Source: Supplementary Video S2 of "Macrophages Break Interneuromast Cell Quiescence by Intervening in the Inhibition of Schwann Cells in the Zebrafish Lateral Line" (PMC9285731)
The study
The authors remove sensory organs (neuromasts) of the posterior lateral line in zebrafish larvae, by cutting the tail fin or by chemical-genetic ablation, and study how the remaining lateral line responds and what controls this.

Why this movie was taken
It is part of the basic description of the response to fin amputation. An Et(HG7L) larva had its tail fin cut at 3 days post-fertilization, removing the distal neuromasts L6-8, and was embedded in agar. No drug is mentioned. Green is EGFP from an enhancer trap, in the interneuromast cells and mantle cells of the lateral line, weaker in some supporting cells; the line also marks muscle segments in the trunk. The film covers the second of three phases the authors define; the exact time after cutting is not given. Single green-channel view; the cut edge is toward the bottom. White arrowheads were added by the authors. One frame every 6 min for 6 h (printed clock 00:00:00 to 06:00:00). Scale bar 25 µm. The legend says confocal; the main text says light-sheet.

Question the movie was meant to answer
How do the labelled lateral line cells near the cut behave over these hours, in shape, position and movement?

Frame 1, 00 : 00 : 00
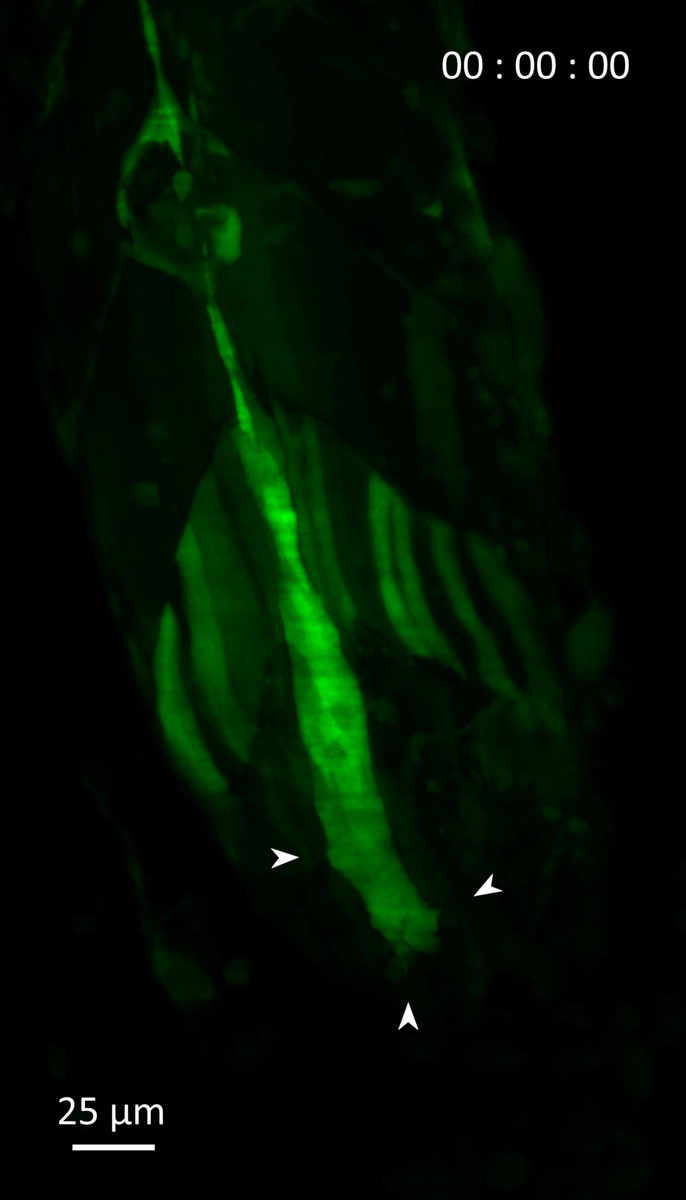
The posterior lateral line is a chain of sensory neuromasts in the skin that detect water movement. In each neuromast, hair cells and supporting cells sit inside a ring of mantle cells, and thin strands of interneuromast cells link one organ to the next. Both cell types are left behind by a primordium that migrates toward the tail in the embryo. In intact larvae, interneuromast cells are held largely quiescent, yet they can proliferate and form new neuromasts. Here the cut has removed L6-8, so the film asks what the surviving cells do at a newly created end of the line.

The cells have already reorganised. The last surviving neuromast still shows its EGFP-positive mantle ring around a dim centre, and a slender interneuromast strand leaves it toward the cut. That strand then thickens into a solid column roughly 20 µm wide and over 150 µm long, so many cells have probably gathered there, by migration, proliferation or both; one frame cannot separate these. The column's blunt tip, marked by the arrowheads, has a ragged edge with small projections, suggesting motile leading cells. Labelled muscle fibres in the flanking myotome provide a fixed reference against which any advance can be judged.

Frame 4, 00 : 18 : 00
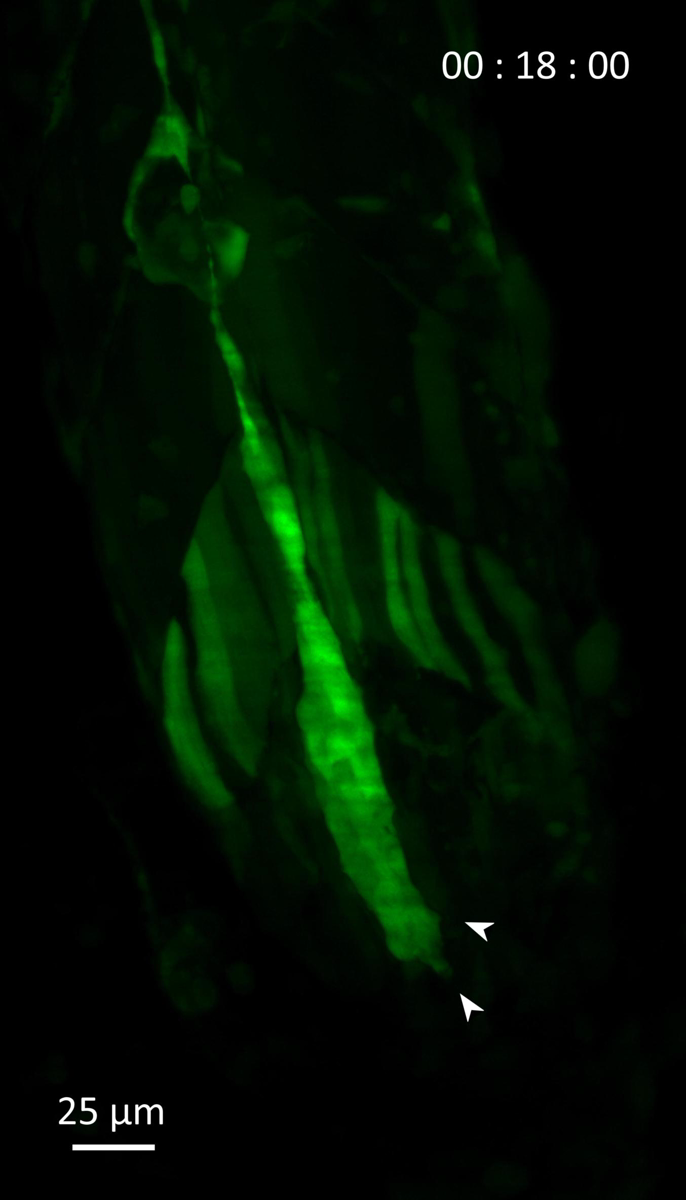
The leading cells are probing the tissue toward the cut more than they are advancing. The single fine process at the tip is replaced within 6 min by two slender projections, which become a clearer fork by 12 min; at 18 min one oblique spike dominates, beside a small side bulge. This turnover supports the earlier suggestion of motile leading cells, with actin-driven filopodia or narrow lamellipodia the likely basis, though actin is not labelled.

The tip lies a few micrometres nearer the cut, but the muscle fibres have shifted by a similar amount, so net migration over this interval is small or undetectable. The cells behind are rearranging: the column has narrowed into a neck beside the muscle fibres, while its distal part stays broad. Cells may be moving or being drawn toward the tip, or elongating in place; without nuclear labelling these cannot be separated. The strand to the neuromast remains continuous, so the group still behaves as a connected collective.

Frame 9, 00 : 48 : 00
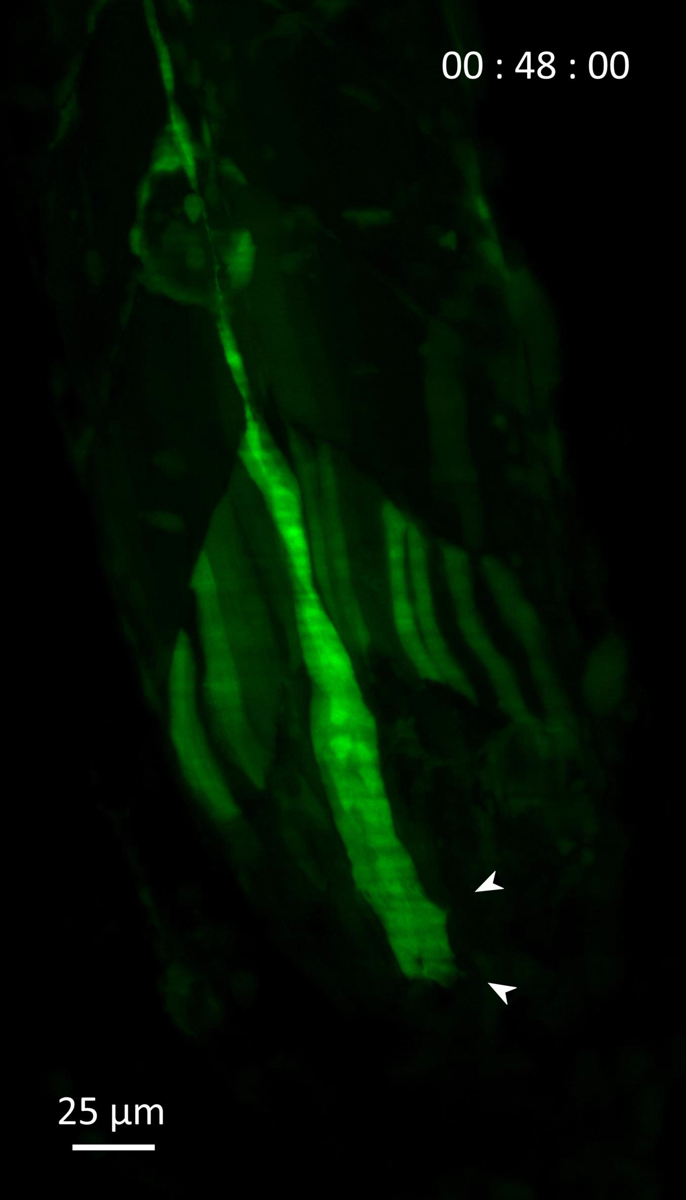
Protrusive activity is not confined to the leading cells. While the tip keeps remodelling, from a fork through a single lobe to a blunt, notched edge with a short spike, cells along the flank and at the rear of the column also push out small projections. The marked ones appear near the rear at 24 to 30 min and midway along at 36 min, and none clearly persists. Followers are therefore probably motile too, as in the embryonic primordium, where trailing cells also extend protrusions, although rounded cell edges could give similar bumps.

This activity still yields little travel: the tip and muscle fibres have both shifted about 4 to 6 µm toward the cut, leaving at most a micrometre or two of true advance. Meanwhile the column's middle has slimmed modestly, and its rear broadens more abruptly where it meets the thin strand. Local cell rearrangement or shape change explains this best; no division is evident. The strand remains continuous.

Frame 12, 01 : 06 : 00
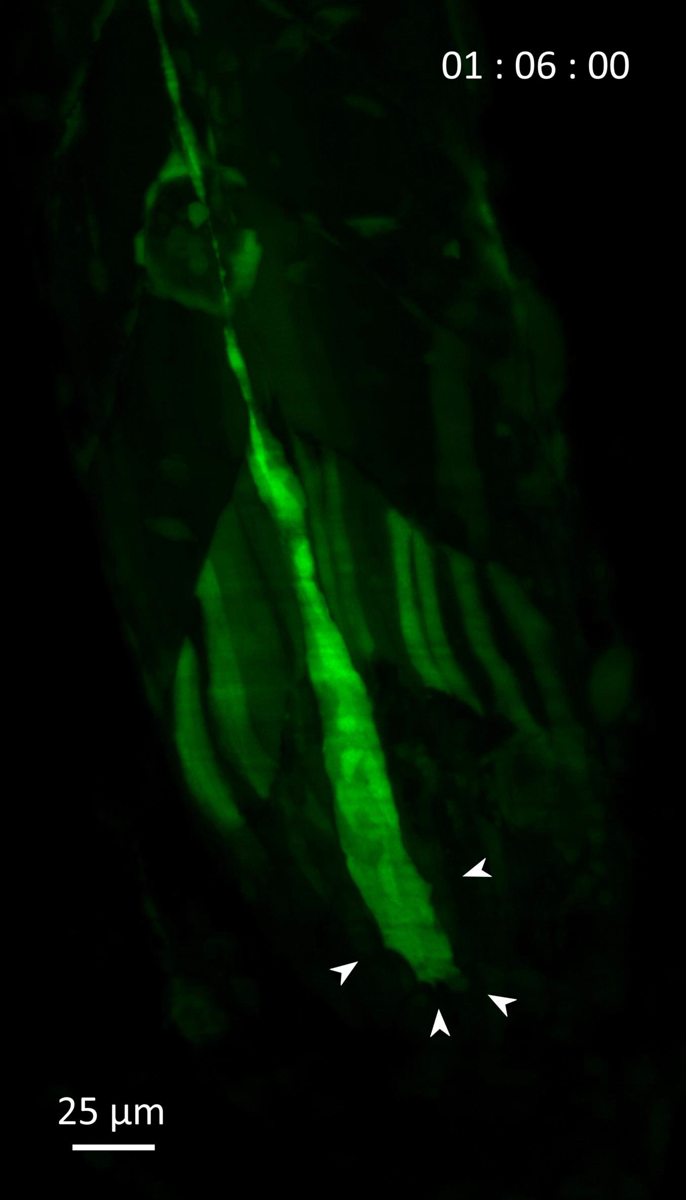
The leading cells keep reshaping their front without gaining ground. The broad, notched edge becomes a tapered front by 60 min; at 66 min it is a narrow lip with short spikes, set off from a shoulder on one side. Protrusive activity may thus be concentrating in fewer cells at the apex, though a brief retraction of their neighbours would look the same. A pointed bulge on the opposite flank sharpens at 54 min, then flattens, while a small bump appears farther back at 66 min, so lateral protrusions are also short-lived.

At the rear, a marked projection at 54 min is gone 6 min later. By 66 min the cells there form a swelling separated from the main column by a narrower neck, probably as cell bodies shift or round up; no division is resolved. The muscle fibres have moved about 3 µm toward the cut and the tip at most about 2 µm, so the front has made no true advance and may have slipped back slightly. The strand to the neuromast is still continuous.

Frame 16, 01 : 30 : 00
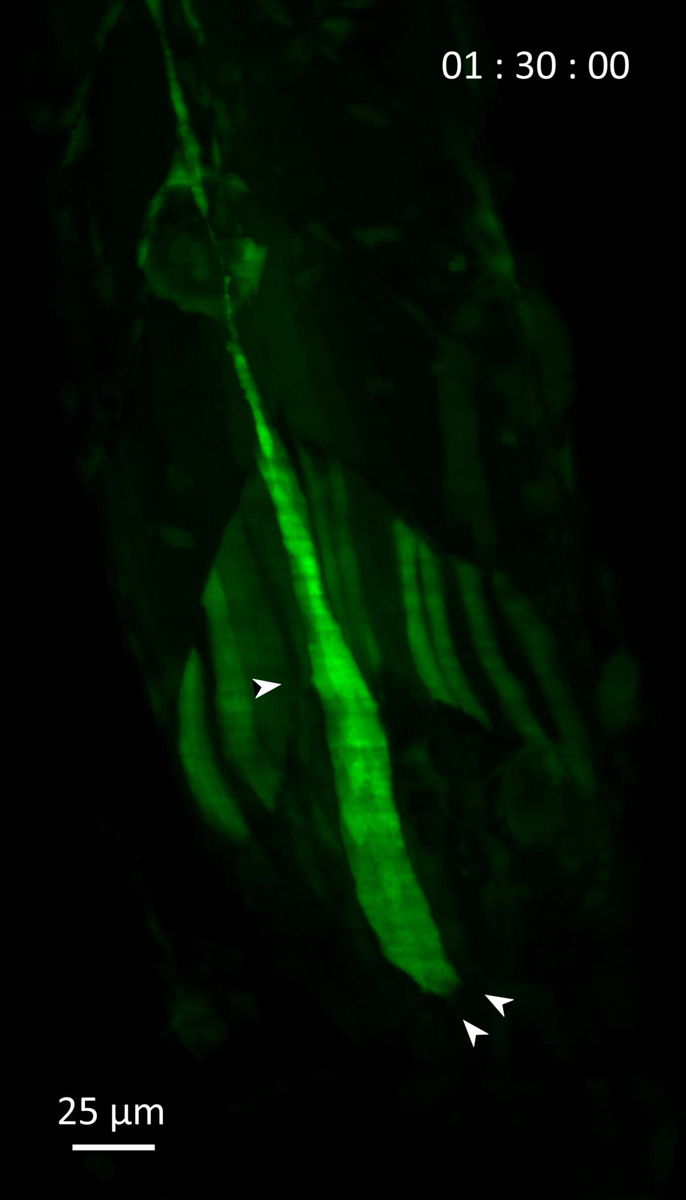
The cells at the rear are being redistributed along the column while the front keeps probing. The swelling noted at 66 min lengthens by 72 min and then merges into a smooth taper, so its cells probably stretched out or slid toward the main group. Its loss without a visible pair of rounded daughters argues against division. A marked shoulder bulges from the flank where the column widens at 78 min, shrinks at 84 min and is present again at 90 min, so cells well behind the tip also change shape repeatedly.

At the front, the leading cells go from a notched edge to an oblique point at 78 min, a wider edge with spikes at 84 min, and a narrower lip at 90 min. This renewed broadening weakens my suggestion that protrusion was concentrating at the apex. The tip again moves no farther than the muscle fibres, about 3 to 4 µm, so the collective rearranges internally without detectable advance.

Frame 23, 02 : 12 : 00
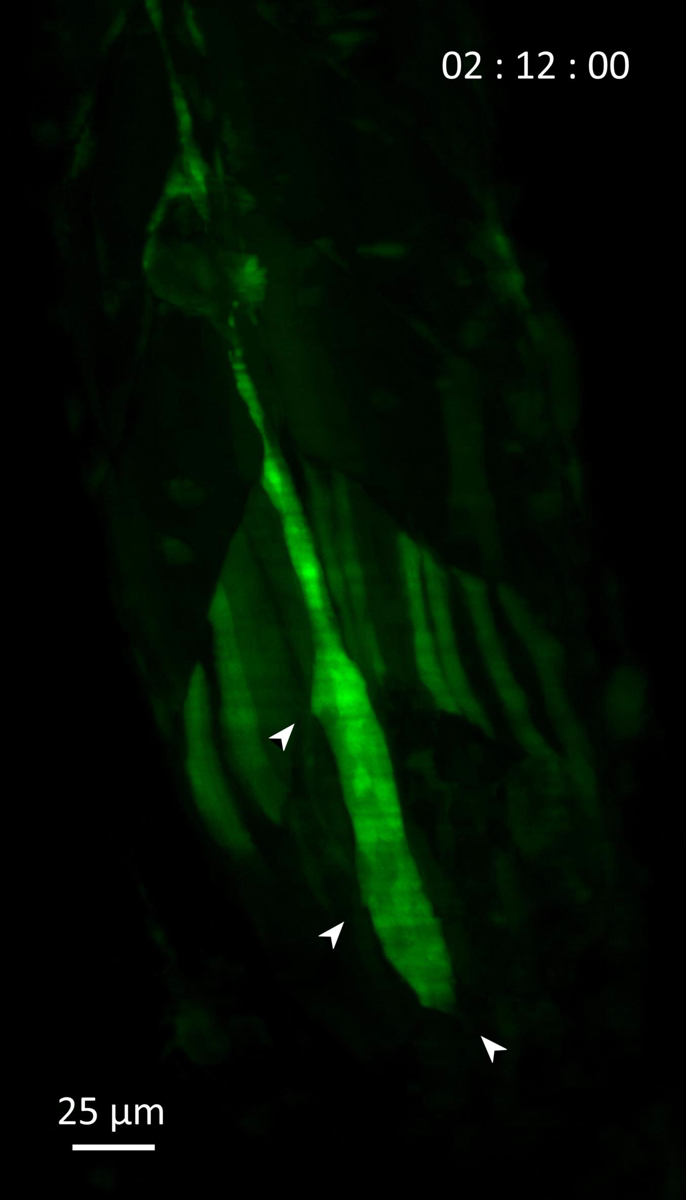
The leading cells make their most directed reach so far, then withdraw it. Two processes at the front at 96 min give way to a single tapered extension about 7 to 8 µm long by 108 min. By 120 min the front is blunt, and at 132 min only a short oblique lip remains. The reach probably failed to gain stable adhesion or traction, though neither is visible here. The tip ends about 5 µm nearer the cut, but the muscle fibres moved about 4 µm, so again no clear advance remains.

Followers keep changing shape. A flank cell where the column widens raises a small point at 120 min that becomes a backstepped shoulder by 132 min, lasting longer than most earlier side projections. The column behind it has slimmed, consistent with cells shifting forward or elongating. At the neuromast, a very fine thread that had crossed the mantle ring toward the strand on its other side fades between 114 and 132 min, and the strand just beyond the ring turns faint and beaded. Stretching could do this, but the mantle ring and muscle have dimmed too, so a focus shift could explain it; detachment is not established.

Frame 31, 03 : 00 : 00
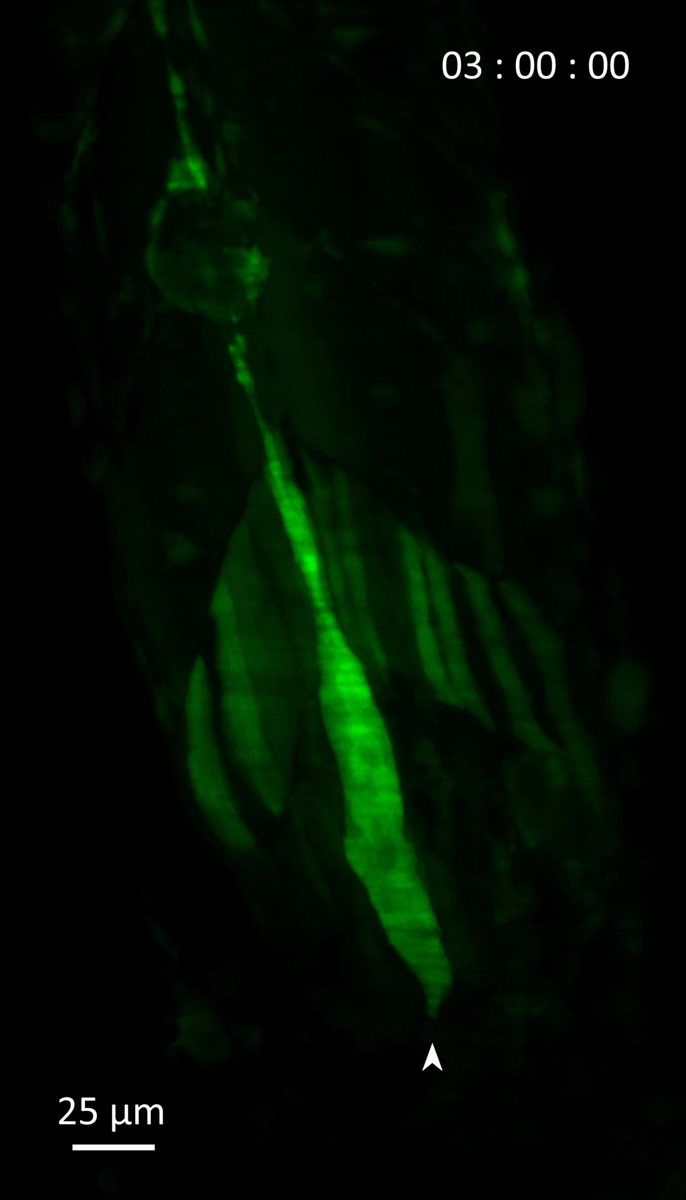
The leading cells have shifted from a broad, blunt front to a narrow, pointed one, and the reach changes direction. A hair-thin process lies ahead of the tip at 156 min. By 162 min the front tapers obliquely in the same direction, but one frame later, at 168 min, it points more directly along the body axis toward the cut, and this narrow process, roughly 8 to 10 µm long, persists at 174 and 180 min. A switch within 6 min may be one process replacing another rather than one process swinging round. Probing may thus precede steering, though the cue is unseen. With the muscle fibres nearly still, the tip is about 2 µm farther on relative to them, mostly by elongation of the front.

Behind it, the distal column slims toward its tip, while a flank bulge forms beside a dim, rounded area, perhaps a nucleus or weakly labelled cell. The earlier rear shoulder smooths out by 150 min, so it too was transient. Near the neuromast, the strand has thinned to beads and a fine thread. Stretching or cell departure could cause this, but the mantle ring is also dimmer and less sharp than at 132 min, so a focus change remains possible and a break is unproven.

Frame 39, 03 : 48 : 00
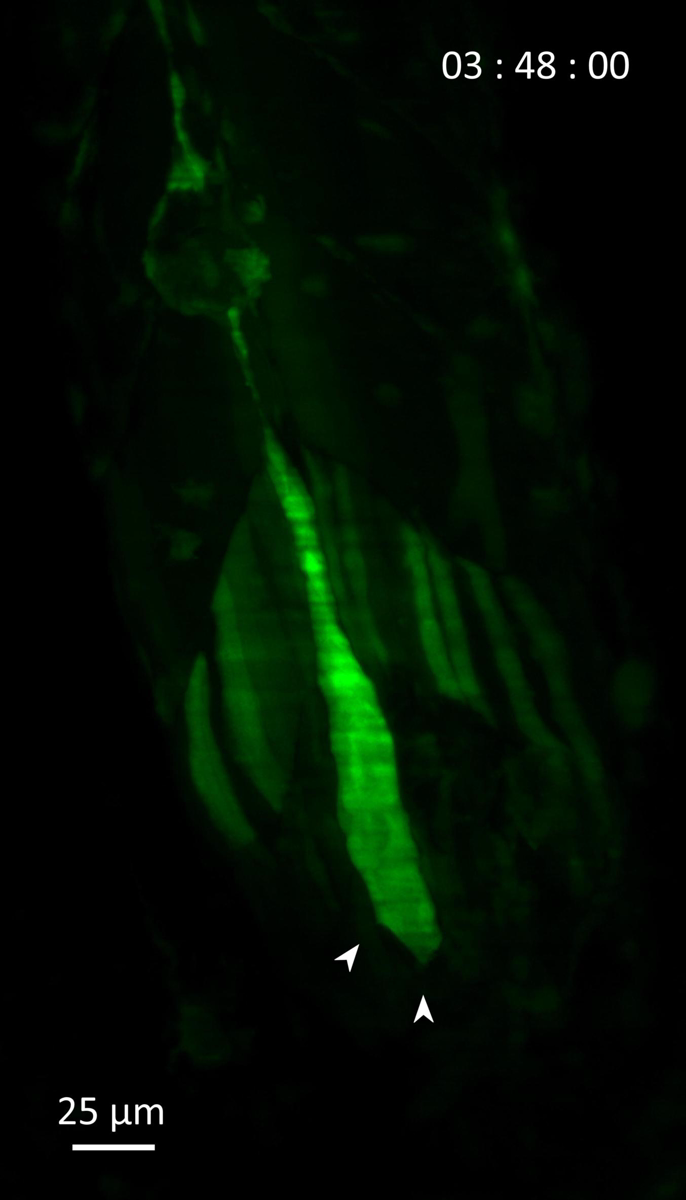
The leading cells have extended their longest reach so far, then lost it, and this time the whole front draws back. The narrow process gains about 3 µm by 186 min, then shortens to a point by 198 min. Several small projections replace it at 204 min, and short points appear on the tip's flank at 222 min, so protrusion continues while the front loses ground. By 228 min the end is broad, with a side corner and a small apical point, about 15 µm behind its position at 180 min. The muscle fibres have barely moved, so this is a real withdrawal, fastest in the last 6 min. It exceeds the process's own length, so the cell bodies behind also pulled back, probably by contraction after weak adhesion, although a tip dipping out of focus could add to it.

This weakens my idea that the reach was steering the group. The rear end of the column stays in place, so the column has shortened. The strand now runs visibly to the mantle ring, arguing against a break.

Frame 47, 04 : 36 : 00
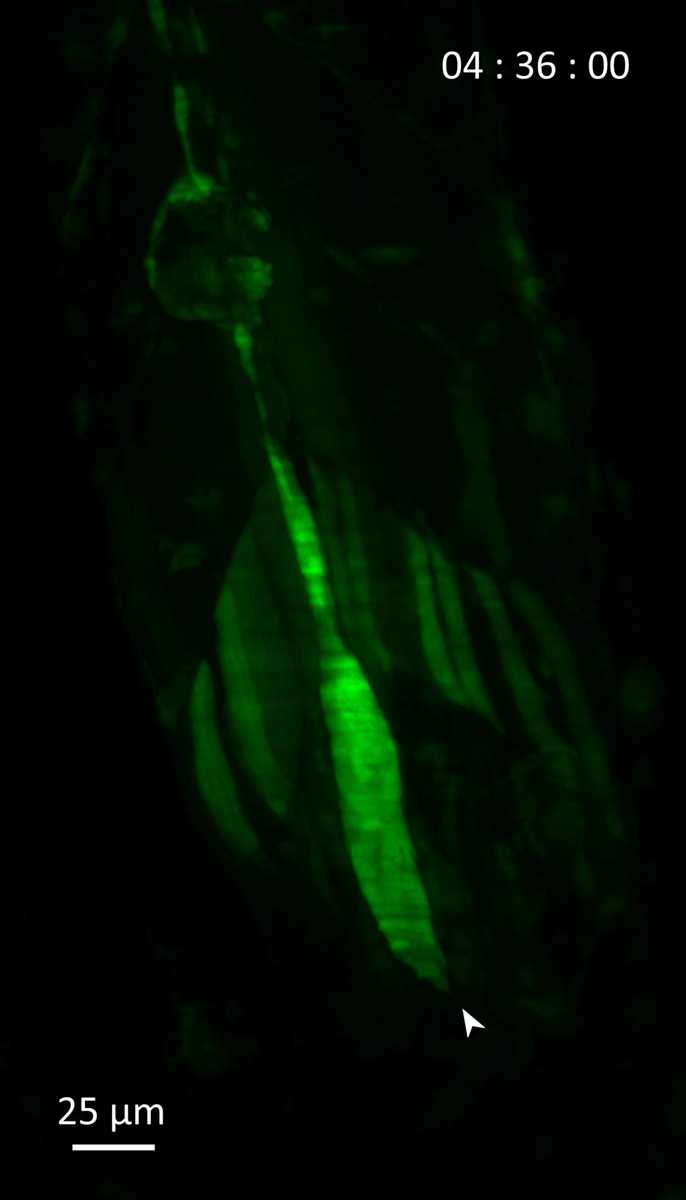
The leading cells resume reaching after the withdrawal and win back part of the lost ground. The broad, cornered end narrows onto one side and by 246 min forms a tapered, oblique point; it flattens into a two-cornered edge at 252 min, splits into small adjacent points, and ends as a single short spike. The tip finishes about 9 to 10 µm farther on while the muscle fibres move only 2 to 3 µm, leaving roughly 7 µm of real re-extension, mostly in the first 18 min. That is about half of what was lost, so the withdrawal was a reversible cycle, probably of protrusion, weak adhesion and contraction, rather than the end of outgrowth.

The broad part of the column keeps its width, about 17 to 19 µm, as its tip extends, so the gain comes from the front respreading rather than from the whole group stretching thinner. At the rear, the column now meets a thinner, dimmer neck at a sharper shoulder, perhaps from cells packing forward, though motion during scanning could exaggerate this step. The strand remains traceable to the neuromast, as a fine beaded thread.

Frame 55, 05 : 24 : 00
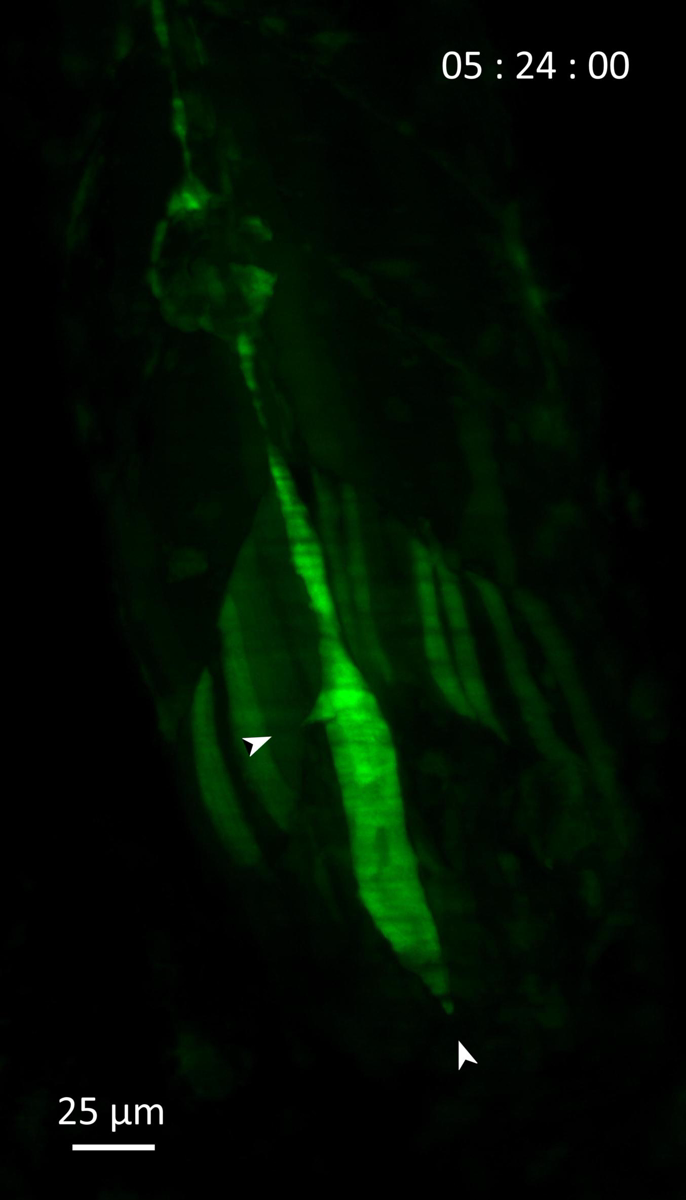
The leading cells are back to fine probing at the apex, with little progress by the group. A hair-thin process appears at 282 min and is lost by 294 min; a short knob forms at 306 min, shrinks to a point by 318 min, and by 324 min a slim process with a bead at its end reaches several micrometres ahead. The tip moves about 7 µm while the muscle fibres move about 3 µm, so the roughly 4 µm gained is mostly this process, not cell bodies.

A follower at the rear shoulder is unusually persistent. Its side projection is present from 288 to 300 min, shrinks to a corner at 306 min, then sharpens again at the same place into a hook by 324 min. One cell probably protrudes there repeatedly, pointing sideways and slightly toward the cut. A smaller bump on the opposite flank fades by 318 min. The abrupt step from neck to column has softened into a taper, which weakens my suggestion of cells packing forward there.

Behind the neck, the link to the neuromast is failing. The thread is still traceable at 294 min, but by 324 min beads beside the mantle ring are separated from the neck's tapered end by about 5 to 6 µm with almost no label.

